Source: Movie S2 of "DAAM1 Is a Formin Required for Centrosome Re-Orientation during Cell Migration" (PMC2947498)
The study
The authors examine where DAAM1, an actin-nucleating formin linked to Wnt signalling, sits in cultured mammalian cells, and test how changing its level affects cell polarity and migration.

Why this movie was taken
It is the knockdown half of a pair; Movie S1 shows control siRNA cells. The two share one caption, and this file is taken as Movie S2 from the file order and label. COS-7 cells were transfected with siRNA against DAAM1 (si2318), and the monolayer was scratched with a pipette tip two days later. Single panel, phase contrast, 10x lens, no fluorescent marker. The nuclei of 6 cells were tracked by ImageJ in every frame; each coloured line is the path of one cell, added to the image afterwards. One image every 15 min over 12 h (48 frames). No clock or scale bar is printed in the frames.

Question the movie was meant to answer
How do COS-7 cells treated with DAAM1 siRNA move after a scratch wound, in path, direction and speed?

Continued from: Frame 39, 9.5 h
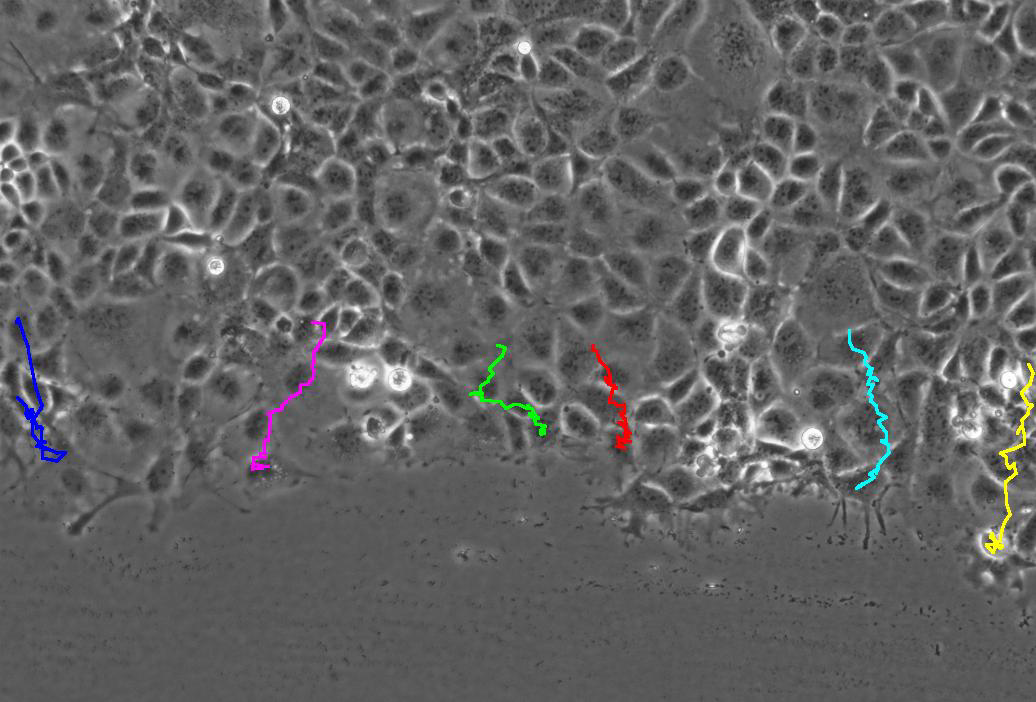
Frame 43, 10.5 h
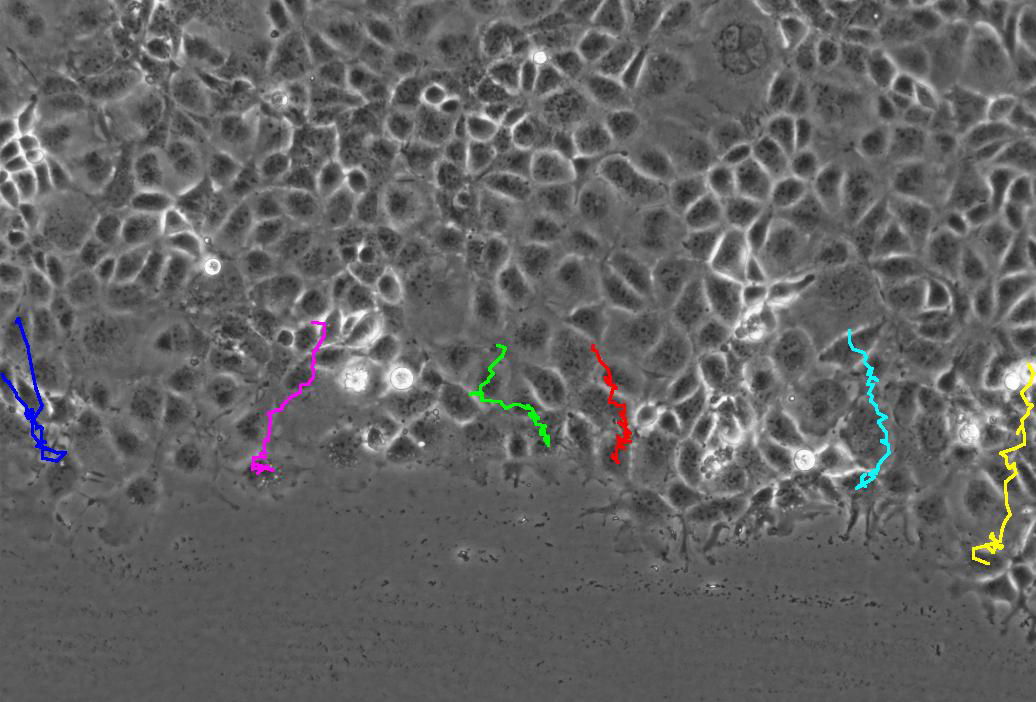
The margin cells keep rebuilding their fronts without converting them into travel. Between the first and second tracked cells, the long oblique arm pulls back between 9.8 and 10.0 h and thin, irregular lamellae spread in its place, probably as contraction wins and branched actin regrows over a wider front. The far-right cell re-spreads from its rounded state by 10.0 h, so that rounding was not death, but its nucleus moves along the wound, forward, then partly back. Its adhesion recovers while its direction does not hold. The fifth nucleus loops in place behind persistent spikes, the second jitters, the third and fourth creep forward, and the leftmost retreats farther into the sheet, reaching the field's edge by 10.5 h.

Division probably continues behind the margin. Just right of the fourth tracked cell, a cell domes up by 9.5–9.8 h, stretches along the wound at 10.0 h and is two small bodies by 10.2 h. Right of centre, beside a bright, blebbing cell, a flat cell holds an irregular dark chromatin-like clump from about 9.2 h, contracts at 10.0 h and becomes two dark bodies by 10.5 h, one drawn out into a process. Entering mitosis while DAAM1 is targeted shows that cell-cycle progress is not blocked here.

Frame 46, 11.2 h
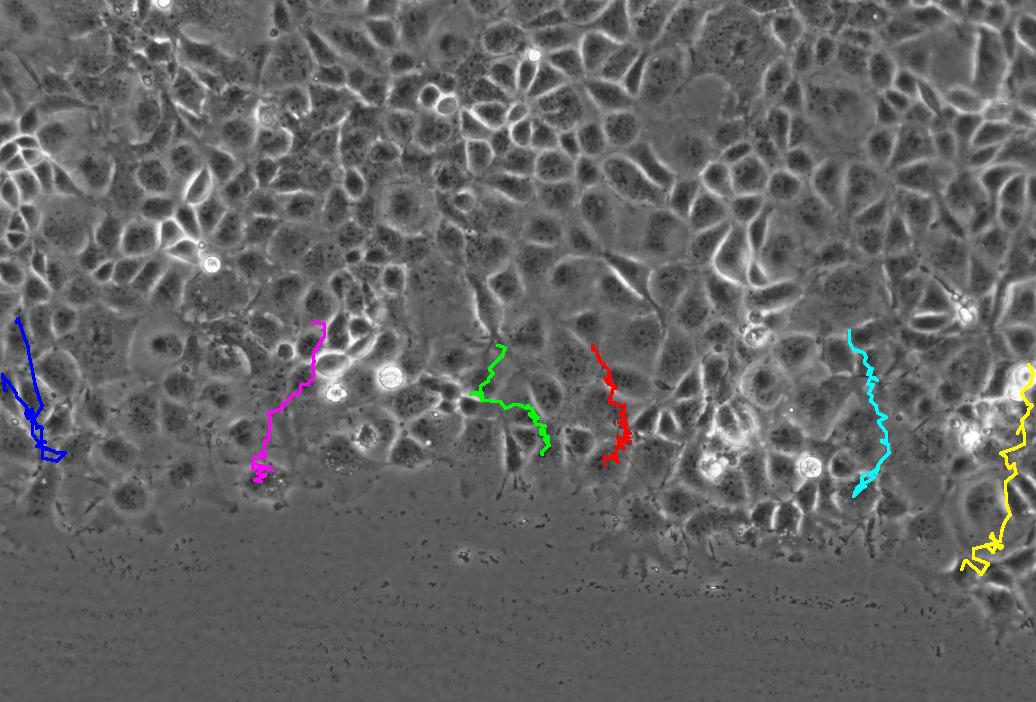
The new cell pairs behind the margin now flatten, while the tracked nuclei still gain little ground. The bright spindle right of centre and the dark body beside it lie flat by 11.0–11.2 h, and the pair right of the fourth tracked cell spreads side by side, as expected of daughters regaining adhesion. Nearer the margin, the stretched cell beside the fifth nucleus contracts at 10.8 h; whether it is dividing is unclear. By 11.0 h a broad lamella has spread behind it, probably because a neighbour is filling vacated dish. Protrusion therefore also occurs inside the sheet.

Behind the third and fourth nuclei, cells elongate roughly toward the wound by 11.0 h, and a margin cell near the third sends a thin process into the gap. They may be crawling, being pulled or, since stretched cells here have divided, preparing to divide. The second, third and fifth nuclei creep forward, the fourth slips sideways and the far-right one zigzags along the wound. The leftmost, at the field's edge, turns slightly back toward the gap, so its track is only partly informative.

Of the paired bright bodies, the blebbing one shrinks by 11.0 h, favouring death over mitosis for that cell, and the smooth sphere stays undivided.

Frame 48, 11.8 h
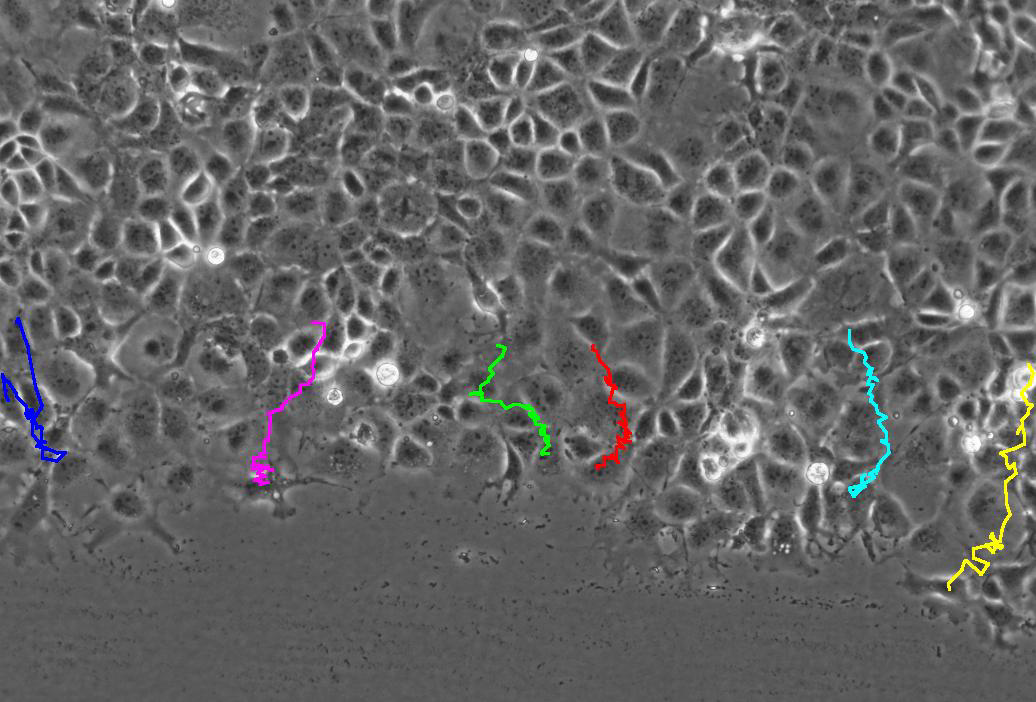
The margin cells end the movie as they spent much of it, remodelling protrusions while most nuclei stay put. Between the leftmost and second tracked cells, a broadly spread cell draws into a star with several arms by 11.8 h. The second tracked cell extends a thin process along the wound, and the process near the third thickens and forks; contraction is probably concentrating each front onto a few adhesions. The far-right nucleus alone gains clearly, moving obliquely into the gap as its cell elongates. The fourth slips sideways; the second, third and fifth jitter.

Behind them, the dark stretched cell above the fourth nucleus thins in the middle at 11.5 h and is two bodies by 11.8 h, probably another division of a stretched cell. The smooth sphere stays undivided.

After 12 h the gap remains open. Under DAAM1 siRNA the cells still protrude, contract, broadly sense the free side and probably divide, but the tracked nuclei have slowed: their mean gain over the last four hours is about a third of that over the first four. Part of the early gain was probably the folded edge settling. Impaired polarity fits the slow, often sideways travel, as do neighbour tension and scratch damage; this field alone cannot separate them.

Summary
A scratch frees one side of a COS-7 sheet. Cells there should build actin protrusions, grip the dish and contract to pull their bodies forward; DAAM1's unbranched filaments may help keep a direction. Here, under DAAM1 siRNA, the thick, folded margin (0.0 h) mostly flattened by 3.0 h, and all six tracked nuclei moved toward the gap, partly perhaps by passive unfolding. A far-right lamella collapsed by 2.5 h, and a taut border left of centre formed by 4.2 h and loosened by 5.8 h. From then on, margin cells repeatedly built lamellae, forks and spikes that often retracted. Around 6–7 h, some protrusions held and a cell body followed, but from 7.7 h most tracked nuclei gained little. Behind the margin, several cells probably divided, some while stretched or flat (8.8–9.2, 10.2–10.5 and 11.8 h), and a few others blebbed or fragmented. The gap was still open at 11.8 h. The cells can therefore protrude, contract and probably divide, but they turn this into travel inefficiently.

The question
The knockdown cells head the right way but gain ground slowly and indirectly. Five tracked cells end clearly deeper in the gap. The leftmost breaks ahead by 3.0 h, then loops back, losing about half its gain and reaching the field's edge by 10.5 h. The third turns along the wound (5.8–6.8 h), and the second, fourth and fifth jitter late (9.5, 11.8 h). The far-right cell gains most, with one nearly straight run around 6–7 h. In the matching control movie, six tracked cells gain about 1.7 times as much on average. From hourly positions, net displacement is 0.76–0.95 of path length in controls and 0.23–0.81 here, although tracking noise weighs more on slow cells. Knockdown paths are about four fifths as long, but their gapward gain is about three fifths of control. The margin itself advances about two thirds as far by 8.8 h. Controls also slow after 4 h, but less. Their paths bend too, and one nucleus stalls and turns. The pair therefore fits slower, less directed migration after DAAM1 siRNA. It is one field each, with chosen cells and a differently folded edge, so cause needs replicates, confirmed knockdown and rescue. Without a scale bar I cannot give µm/h.

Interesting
1. Fronts switch from sheets to spikes quickly: right of the fourth tracked cell, a smooth lamella at 5.5 h is perforated at 5.8 h and branched fingers at 6.0 h. Adhesions may hold as ribs while the sheet between them tears back. The change is clear, the cause a guess. Imaging actin and paxillin every few seconds to a minute, in control, knockdown and siRNA-resistant DAAM1 rescue cells, would test it.

2. Cells behind the margin that look strained are probably dividing: one with dark, chromosome-like bars at 7.7–8.0 h separates around 8.8–9.0 h, and others become two by 9.2, 10.2–10.5 and 11.8 h. They round little, perhaps because crowded neighbours and persistent adhesions hold them. I am fairly confident of most pairs, least of the last. A histone marker would confirm them, and blocking division would show whether added cells help the margin advance.

3. Blebbing cells and undivided spheres gather near the margin from about 7 h; one blebbing cell fragments by 8.8 h. Delayed death from scratch damage or siRNA stress is likely for that cell, uncertain for the spheres. A live caspase reporter with a DNA dye, in scratched and unscratched control and knockdown sheets, would separate death from mitosis and show its source.

